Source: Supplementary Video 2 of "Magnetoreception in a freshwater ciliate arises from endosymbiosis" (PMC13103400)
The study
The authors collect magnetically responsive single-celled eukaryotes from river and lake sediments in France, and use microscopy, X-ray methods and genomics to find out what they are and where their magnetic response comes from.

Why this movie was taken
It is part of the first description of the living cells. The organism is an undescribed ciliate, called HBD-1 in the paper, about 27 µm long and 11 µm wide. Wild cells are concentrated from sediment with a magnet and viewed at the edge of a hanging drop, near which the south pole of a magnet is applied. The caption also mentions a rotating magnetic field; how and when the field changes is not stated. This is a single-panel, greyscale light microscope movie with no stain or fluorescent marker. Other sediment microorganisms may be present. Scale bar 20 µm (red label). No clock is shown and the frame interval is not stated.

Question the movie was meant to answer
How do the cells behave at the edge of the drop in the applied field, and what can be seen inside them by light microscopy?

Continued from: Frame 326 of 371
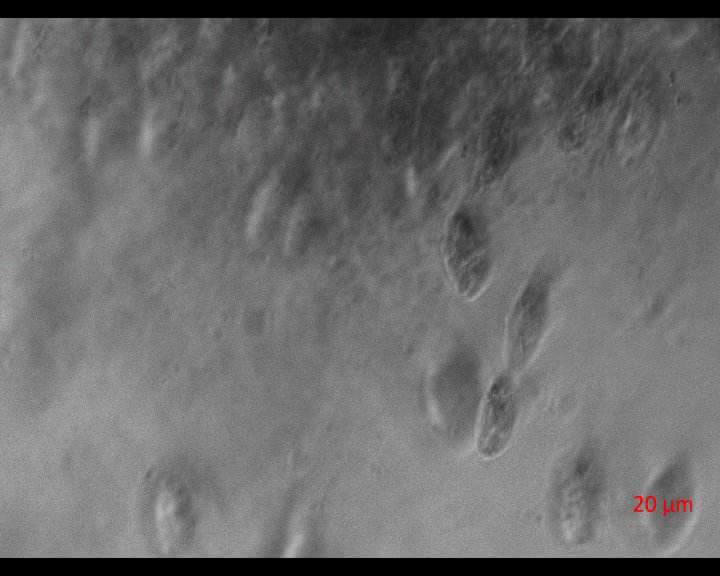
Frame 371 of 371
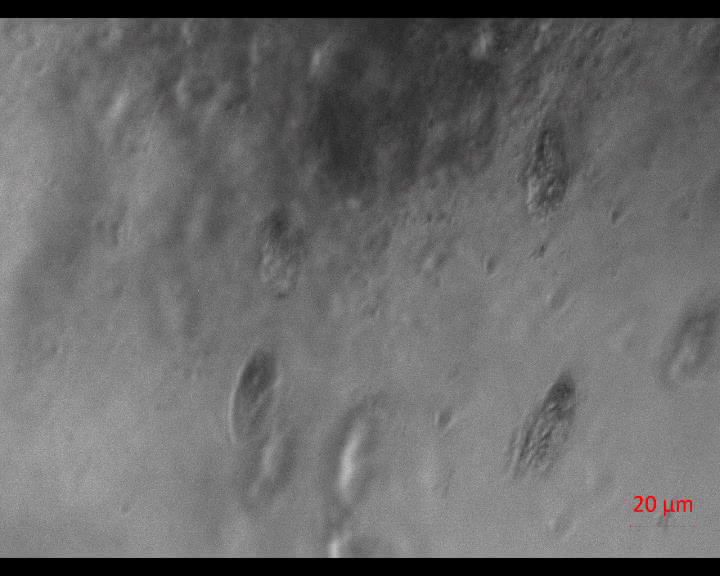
The ciliates go on shuttling to the end, and the last long retreat gives the clearest evidence for reversed ciliary beating. A granular cell backs out at the right and covers about 105 µm, its darkest end crowdward and its outward end trailing ragged filaments that could be cilia. Within about 15 µm of its path, a much smaller body advances crowdward by about 50 µm, and other small bodies move slowly either way. A single outward current cannot explain such opposite motion, though the smaller body could itself swim or lie at another depth.

That cell first straightens, then tilts about 30° again as it slows, so any magnetic torque sets a loose average heading. A granular cell at the left advances about 80 µm and another at the right about 60 µm. The end-to-end pair separates, so it was an encounter; the cell with pale curved lines retreats about 80 µm out of view.

No collective rotation has appeared. The parallel bodies fit magnetic alignment, but without a visible response to a field change it is not proven here, and the dark crowdward inclusions remain unidentified.

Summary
These ciliates swim by ciliary beating while something, probably magnetic torque on material inside the cell, keeps their long axes roughly toward the drop edge. No clock is shown, so times are frame numbers. From the first frames onward, cells shuttle to and from the crowded edge, and neighbours often move in opposite directions. Retreating cells keep the same, usually darker, end toward the crowd. Several stop and return without a U-turn (frames 142, 176, 220, 307), which points to reversed ciliary beating. Near frame 273, at least five cells retreat almost together, but by frames 292–307 they stall or return one by one. Small bodies, perhaps bacteria or small protists, move both outward and crowdward at about 2 µm per frame, so they reveal no single current that could carry the cells back; retreaters usually move several times faster. Alignment is loose: cells tilt by tens of degrees and often straighten. A fast crosswise swimmer at frames 306–309, moving about 60 µm per frame, is not aligned. Apparent dividing or paired cells separate, so they were overlaps or encounters.

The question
The movie answers this partly. Cells gather near the edge, stay roughly parallel and shuttle both ways rather than simply accumulating there (frames 77, 116, 247, 371). This fits magnetic alignment, but there is no collective turn: the average axis wanders by only several degrees around a steady heading. In the study's first movie, reversing the magnet makes the dark crowd leave the edge together; nothing like that happens here. There is no field-free comparison, and oxygen, flow or the edge itself could contribute to the pattern. Inside, light microscopy shows granular cytoplasm, vesicle-like or refractile bodies and dark material, often concentrated at the crowdward end (frames 1, 292, 371). The authors' caption places contrasted granules at the anterior pole, which agrees with this end being the front. Some smoother cells show pale curved lines (frames 230, 326). Neither magnetic particles nor a nucleus can be identified, and individual cilia are not resolved.

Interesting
1. Cells back away without turning round. They may combine a fixed magnetic axis with a reversible ciliary motor, perhaps switched by oxygen or contact. In *Paramecium*, calcium entry makes the cilia reverse, and a turn usually follows the backward swim [PMC9946239]; here the turn is mostly missing, perhaps because the field restores the heading. I am fairly confident of backward swimming, but not of its trigger. High-speed imaging of cilia, controlled oxygen gradients, calcium-channel blockers and field reversal would test this.

2. Dark material often occupies the crowdward end: it was the darker end in 21 of 22 retreating and 7 of 8 advancing cells sampled. It could be a magnetic store that gives the body its polarity, or simply food vacuoles. Shading may exaggerate it, and in the study's focus series of a single cell the polar granules switch between bright and dark with focus, so darkness alone does not identify them. Correlative electron microscopy with X-ray iron mapping, and comparison with non-magnetic cells, would test this.

3. Granular and smooth cells swim together. They could be different feeding states, different species, or one form seen at different rolls and focal depths. I am unsure, because focus changes their texture. Single-cell sorting with 18S rRNA sequencing, and through-focus imaging of held cells, would separate these.

